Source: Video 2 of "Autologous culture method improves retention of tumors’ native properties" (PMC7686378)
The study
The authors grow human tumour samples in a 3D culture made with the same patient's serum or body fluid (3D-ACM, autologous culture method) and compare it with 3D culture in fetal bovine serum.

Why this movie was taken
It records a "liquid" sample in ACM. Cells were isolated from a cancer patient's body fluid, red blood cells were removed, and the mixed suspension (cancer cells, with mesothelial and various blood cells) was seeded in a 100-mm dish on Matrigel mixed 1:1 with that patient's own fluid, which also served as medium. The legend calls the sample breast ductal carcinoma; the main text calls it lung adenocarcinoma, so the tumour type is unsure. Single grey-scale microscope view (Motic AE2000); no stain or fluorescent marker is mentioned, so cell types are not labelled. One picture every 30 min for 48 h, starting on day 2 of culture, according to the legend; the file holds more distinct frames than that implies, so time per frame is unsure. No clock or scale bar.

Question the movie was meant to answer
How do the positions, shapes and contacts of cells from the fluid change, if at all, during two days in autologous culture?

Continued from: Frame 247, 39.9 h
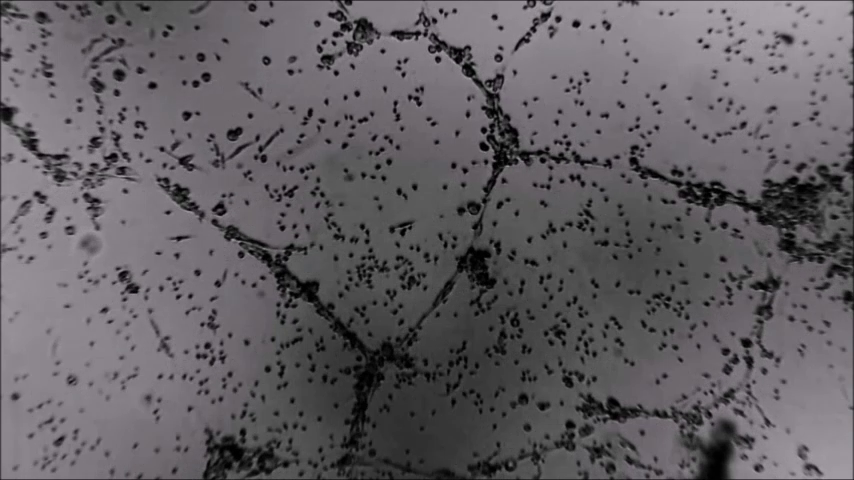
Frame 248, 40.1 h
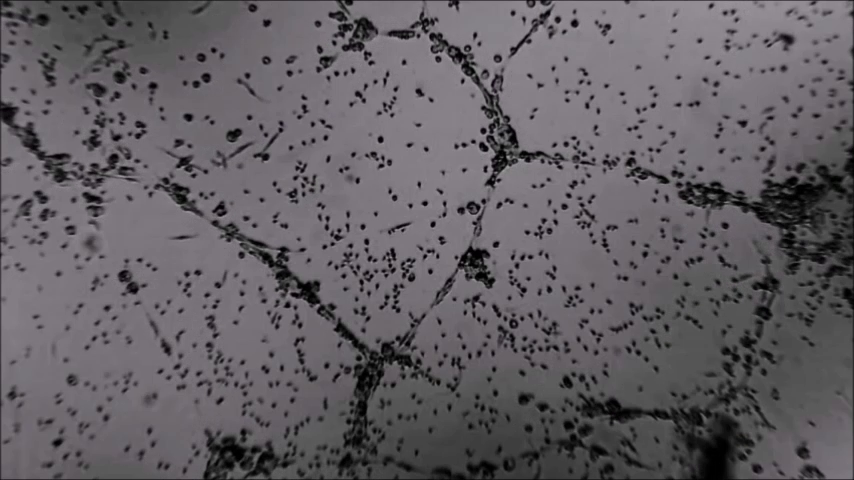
The network keeps its main layout, while the central cord thins sharply just below the Y-junction. The elongated cell that lined this stretch is drawn up toward the junction as a short, compact cell, leaving only a slender, pale strand down to the next spindle cell, and the cell material along this part of the cord falls by more than a third in one step. Retraction of one adhesion by a cell still held at the junction would explain this; cells creeping toward the junction would look similar. The cord does not part, so very little seems to be needed to hold it.

The Y-junction's upper right arm is now nearly continuous, so the rebuilding seen at 39.9 h has progressed. A short side branch may also be starting at the lower junction, where round cells form a slanting row ending at a thin, curved cell or process. One frame cannot show whether it will last.

Nearly all small round cells reshuffle while the junctions stay put, again fitting weak attachment. The shading changes abruptly, which makes cords look paler and may exaggerate the thinning.

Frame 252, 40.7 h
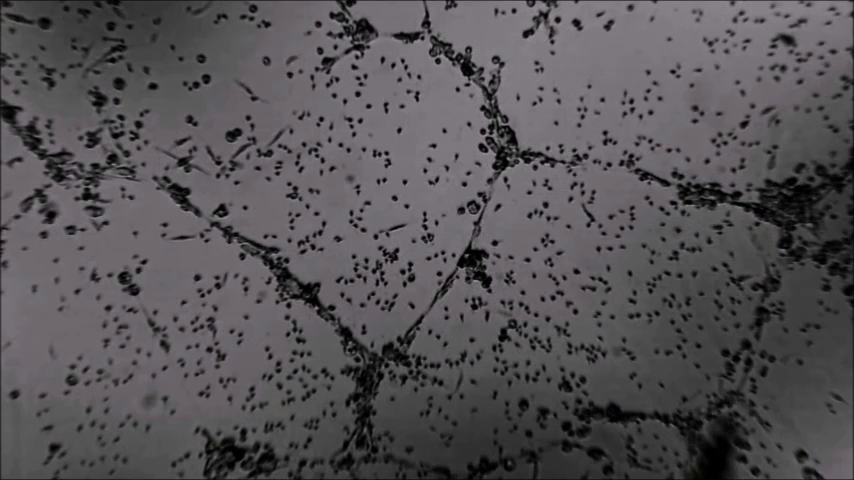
The network's newest link opens while the older cords hold. The Y-junction's upper right arm, which I called nearly continuous at 40.1 h, parts in the last step: its outer cells bunch into a small clump, and the large cell beside the junction draws back to a shorter shape. Withdrawal on both sides again fits tension released when a young, thin contact fails, though cells migrating apart could look similar, and one picture cannot show whether the loss is lasting. The right-hand cord's gap near the junction also widens as its bridging cells disperse.

The possible side branch at the lower junction does not become continuous; its slanting row of round cells stays loose and apart from the curved cell, while the left-hand cord's side process withdraws. Meanwhile, the central cord stays straight, still held below the Y-junction by a strand about one cell wide, and the lower arm's end loosens into diverging strands of elongated cells, probably pulled toward separate anchors. Thinness alone therefore does not predict which link fails: this narrow strand holds while the equally thin new arm opens. Small round cells keep reshuffling.

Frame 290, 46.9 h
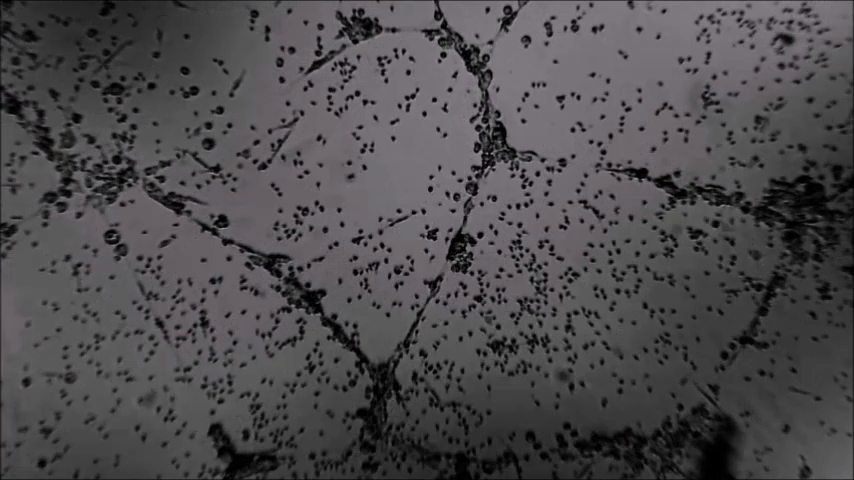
The network keeps its oldest load-bearing cords and renews links at their ends, so the break I described at 40.7 h in the Y-junction's upper right arm was temporary. A fine process already crosses that gap at 41.0 h, and elongated cells meet the cord from about 42.2 to 43.6 h. The arm withdraws into a blunt tip at about 44 h, extends again from 45.1 h, and nearly or just meets the cord by 46.9 h. The left-hand cord's upper tip regains the far-left aggregate as scattered cells gather at the gap, leaving one nearly straight line to the lower junction.

Fine processes from the Y-junction and the right-hand cord reach toward each other from about 42.5 h and almost bridge between 44.8 and 46.2 h, but the gap is open again at 46.9 h. The lower junction also sends out thin strands, at about 41–42 h and again at 44.3–45.6 h, and keeps neither. The right-hand aggregate's downward strand again reaches its aggregate but loses its lower end, while the cord beside the lower-right mass loosens into a broad band of round cells, so the large loop stays open.

The clump on the central cord is drawn into line with it, probably by adhesion and tension. Very small separate cells increase by about a quarter more and reshuffle with no shared direction, which argues against a steady current carrying them.

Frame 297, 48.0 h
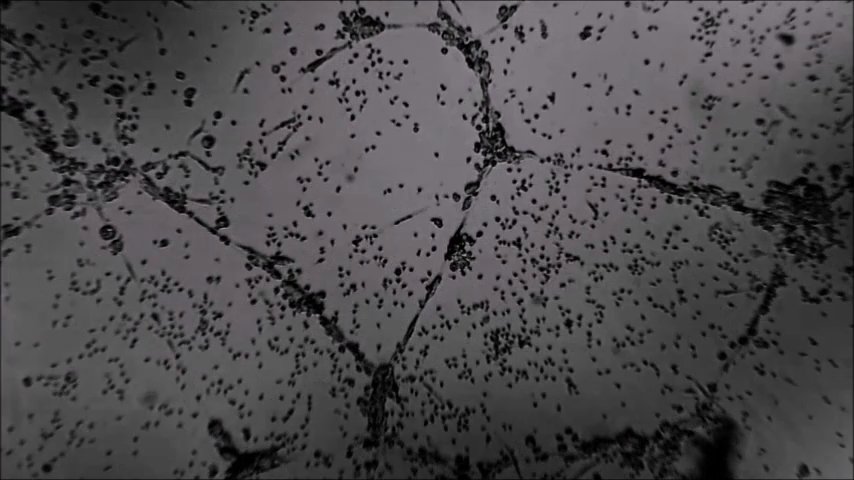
The network ends the movie much as it has worked since the first day: its established cords hold while its ends tighten and exchange links. The stem below the lower junction gathers its scattered round cells into a compact, tapering column, probably through adhesion and contraction, while the loose band beside the lower-right mass stays about as broad as it was. The thin process from the Y-junction and the right-hand cord's tip now nearly meet, with a sparse row of round cells between them. Near the left-hand cord's upper end, elongated cells line up into what may be a new side branch. The right-hand aggregate rounds up and its downward strand again loosens from it, but the strand's lower end lines up with a spindle cell at the lower-right mass and nearly touches it. The large loop thus gains at one end what it loses at the other, and stays open.

The small round cells hardly move in some steps and reshuffle completely in others because many frames repeat the one before and some new pictures follow a longer step, so their speed cannot be judged. Which cells are tumour or mesothelial remains unknown.

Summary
Cells from the patient's fluid build a contractile, multicellular network on the soft gel and keep remodelling it. Cords and clumps are already present at 0.5 h; the opening still shows another field or time, so assembly from scattered cells is not recorded. Between 0.5 and 8.9 h, cords straighten and neighbouring groups connect, often with thin processes or spindle cells crossing gaps before round cells line up behind. By 17–23 h the cords form an incomplete polygonal mesh. Links then break, retract and often re-form (23.8–31.5 h). The central cord's lower arm fails by about 36.5 h and its remaining bridge straightens, leaving a taut junction with the left-hand cord that lasts to 48 h. Adhesion between cells and to the gel, actomyosin traction and migration probably drive this: endothelial cells forming networks on Matrigel pull the gel together beneath them, and blocking myosin stops network formation on a synthetic fibre matrix (PMC6327038). Meanwhile very small separate cells become about eight- to ninefold more numerous and shift independently, largely outside the cords. Times are uncertain: the file holds about 160 distinct pictures, which at one per 30 min would span about 80 h rather than 48.

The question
The movie answers it partly. Positions, shapes and contacts all change: separate cords at 0.5 h are joining by 8.9 h, form a mesh by 23.2 h, and become straighter, slimmer cords by 38.1 and 48.0 h. Elongated cells become apparent within cords as round cells thin out, while clumps compact or are drawn into line. Contacts are dynamic, shown by the central lower arm breaking, rejoining at 29.4 h and being lost by 38.1 h. The movie cannot show which cells are tumour, mesothelial or blood cells, how the first cords formed, or whether autologous fluid is responsible, because it has no markers or serum control. Cords alone do not identify tumour cells, since normal melanocytes also form cables of elongated cells in Matrigel (PMC5338862).

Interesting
First, very small separate cells rise from about 90 in the field in the first hours to nearly 800 at 48.0 h, in every loop and in the centre as well as near the edges. Larger single cells increase far less and the cords do not shrink, so release from cords cannot easily be the only source; division, arrival or settling could be. From about 26 h on, in the loop examined, they show no common drift. The increase is fairly certain, its cause is not. Tracking at shorter intervals with CD45, EpCAM, calretinin, EdU and a death dye would separate these.

Second, failed links often re-form along nearly the same path, as at 29.4, 31.5 and 41.0 h. Aligned matrix may act as a track that outlasts the cells; on Matrigel, deformation by endothelial networks largely remains after the cells are lysed (PMC6327038). The reuse is moderately certain, the track here is a guess. Reflectance imaging of labelled matrix, or laser-cutting a cord and watching regrowth, would test it.

Third, spindle cells lie in the longest-lived cords, suggesting that they bear the load, but cord thickness does not simply predict survival. The central cord narrows to a strand about one cell wide at 40.1 h and still holds, while the slim, aligned right-hand cord loses its link near the Y-junction. My confidence is low. Traction-force microscopy, laser cuts and myosin inhibition, with calretinin, EpCAM and fibroblast markers, would test this and identify the builders.

